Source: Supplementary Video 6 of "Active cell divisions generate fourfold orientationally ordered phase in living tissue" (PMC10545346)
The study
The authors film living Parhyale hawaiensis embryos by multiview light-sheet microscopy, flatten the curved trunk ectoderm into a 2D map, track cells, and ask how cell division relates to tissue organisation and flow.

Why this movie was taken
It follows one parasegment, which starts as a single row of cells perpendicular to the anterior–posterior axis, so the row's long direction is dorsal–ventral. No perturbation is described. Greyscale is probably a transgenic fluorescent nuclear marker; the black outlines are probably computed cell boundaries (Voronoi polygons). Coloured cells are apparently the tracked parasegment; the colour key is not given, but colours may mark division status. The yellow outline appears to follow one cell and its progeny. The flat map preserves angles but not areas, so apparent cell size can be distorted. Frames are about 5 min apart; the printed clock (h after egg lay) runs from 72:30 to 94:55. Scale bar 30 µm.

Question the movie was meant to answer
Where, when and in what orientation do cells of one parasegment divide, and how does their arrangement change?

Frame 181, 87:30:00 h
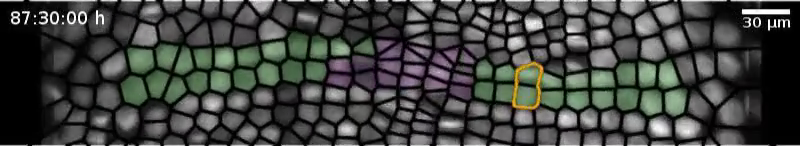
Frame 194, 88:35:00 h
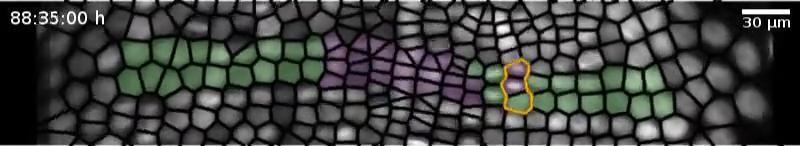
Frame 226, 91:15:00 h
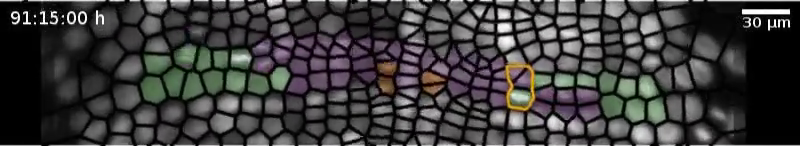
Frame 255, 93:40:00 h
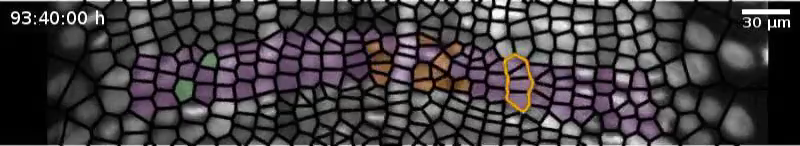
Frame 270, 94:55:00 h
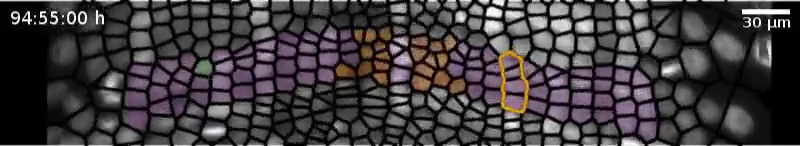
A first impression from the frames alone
Third-round mixed orientations may be a mirror-image, position-specific programme rather than lost order. On the outlined side a posterior-edge cell separates dorsal-ventrally and an anterior-edge cell obliquely at about 93:25. On the opposite side an anterior-edge cell does so at about 94:20 and a posterior-edge cell at about 94:45, while other third-round pairs stack along the AP axis. Similar orientations thus appear at similar positions on both sides, about an hour apart. In malacostracan germbands, divisions after the two aligned rounds are known to be stereotyped 'differential cleavages'. The clusters may look disordered but be deterministic, so 'order wanes' could be the wrong reading. Only a few divisions support the match.

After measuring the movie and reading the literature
Seemingly random late divisions mirror across the midline
In one segment of one crustacean embryo, all five late cell divisions seen beside the midline on the right had a partner at the same position on the left with a near mirror-image direction, 45 to 80 minutes later, although the paper pools such divisions and calls them isotropic.

What could not be tested comes first: no second embryo was available, cell shape was not tested as a cue, positions were matched by eye, and only one parasegment was measured. Determinism is therefore not proven; what follows is a mirror pattern in one embryo.

After two waves of AP-oriented divisions have built four rows (a-d), cells beside the ventral midline divide a third time. The source paper calls this differential cleavage and says the cells divide isotropically.

Ten third-round divisions occur in the coloured parasegment by the last frame, five per side, at the same five positions. In column 1 the posterior-edge cell d1 divides near AP (right f212, left f224), then c1 near AP (f240, f253). The lateral anterior cell a1 divides near DV (f252, f263) and the medial anterior cell b1 obliquely (f259, f268). In column 2, d2 divides near DV (f252, f268). At birth 5 of 5 pairs agree within 10 degrees after mirroring (mean 7.3; shuffled 41.8; p=0.017 of 120 orders). Averaged over three frames the mean is 13.2 (p=0.033), d1 differs by 25 degrees, and 2 of 5 stay within 10. The oblique b1 pair carries most of the evidence for mirroring as opposed to simple matching. The left side lags by 45-80 minutes. The first reader's divisions are confirmed, and the AP pairs it set aside match too.

In the uncoloured neighbours, read by eye, 4 of 4 left-right pairs share an orientation class: anterior d1 AP, d2 DV, c2 DV; posterior d1 AP. The left is later in all four. Only d1, d2 and one c1 can be compared between parasegments, and a1 and b1 not at all. Timing is looser: c2 follows d2 within about 30 minutes anteriorly but not within 90 minutes in the coloured parasegment.

Video 5 is this same embryo shifted by 36 frames, so it adds no replicate.

The paper pools 112 third-round axes over cells, sides and two embryos; its angular deviation of 1.29 is below the isotropic limit of 2. Pooling position-specific, mirrored angles could broaden such a histogram, but I did not re-analyse it. The paper's falling fourfold order still stands: a reproducible pattern can break a lattice.

The kind is known. Amphipod post-naupliar divisions are described as stereotyped, and homologous Parhyale limb cells divide similarly across embryos. What is left as new is five measured mirrored pairs. Retabulating the published axes by row, column and side would decide it.

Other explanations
1. Random orientations agreeing by chance: about 10%. For: five pairs, by-eye matching, jitter, p only 0.017-0.033. Against: 7.3 versus 41.8 deg shuffled; p about 1e-4 (birth) or 0.002 (3-frame) against uniform angles; neighbours agree in class.
2. Mirrored geometry or mechanics sets the angle (shape, neighbours): about 35% as the proximate cue; it would give the same mirror pattern and was not tested here. For: a1/b1 are wedges and d2 a large pentagon on both sides before dividing. Against: the source reports orientation not predicted by local strain, elongation or order parameters (Fig. S20 legend), but pooled over cells.
3. Tessellation, tracking or colouring artefact: about 5%. For: axes jitter up to about 35 deg. Against: raw plates and uncoloured neighbours.
4. The lag comes from imaging or mapping: unlikely, since birth times are read cell by cell; whether other embryos share it is unknown.

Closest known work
Nearest opened: PMC1702535 (amphipod Orchestia). Same: two longitudinal waves, then first differential cleavages drawn with sister bars (Fig. 2D, not viewed), post-naupliar pattern called stereotyped, E(0)aa cells said to divide symmetrically in each body half. Differs: other species, own data on the mandibular region, no angle comparison in the passages read.
PMC5929908 (opened; Parhyale limb lineage). Same: species, tracked differential divisions; homologous limb cells similar but not identical across two embryos. Differs: limb founder cells, lineage and cycle length; no left-right angle test for columns 1-2 in the passages read.
PMC10545346 (source, opened): the same divisions, pooled.
Left as new: five measured mirrored pairs and their lag in columns 1-2 of one Parhyale parasegment. Scholtz 1990, Dohle & Scholtz 1988 and Browne 2005 were not accessible and may already hold the per-cell scheme.

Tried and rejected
Automatic segmentation of full frames gave no output; redone on a crop. Over-split cells made raw orange counts unreliable, so births were placed by hand and checked in the frames around each. Video 5 rejected as an independent test: same embryo, dots hide the cells. Unmirrored comparison fits worse (35.9 vs 7.3 deg), mainly through b1. The 'same five of eight positions' chance of 1/56 is not used, because medial and edge cells are not equally likely a priori. Not run: blind rescoring, cell-shape prediction, a second embryo, measured angles in the neighbours. Searches for the Porcellio, neuroblast and limb-clone papers gave nothing usable.

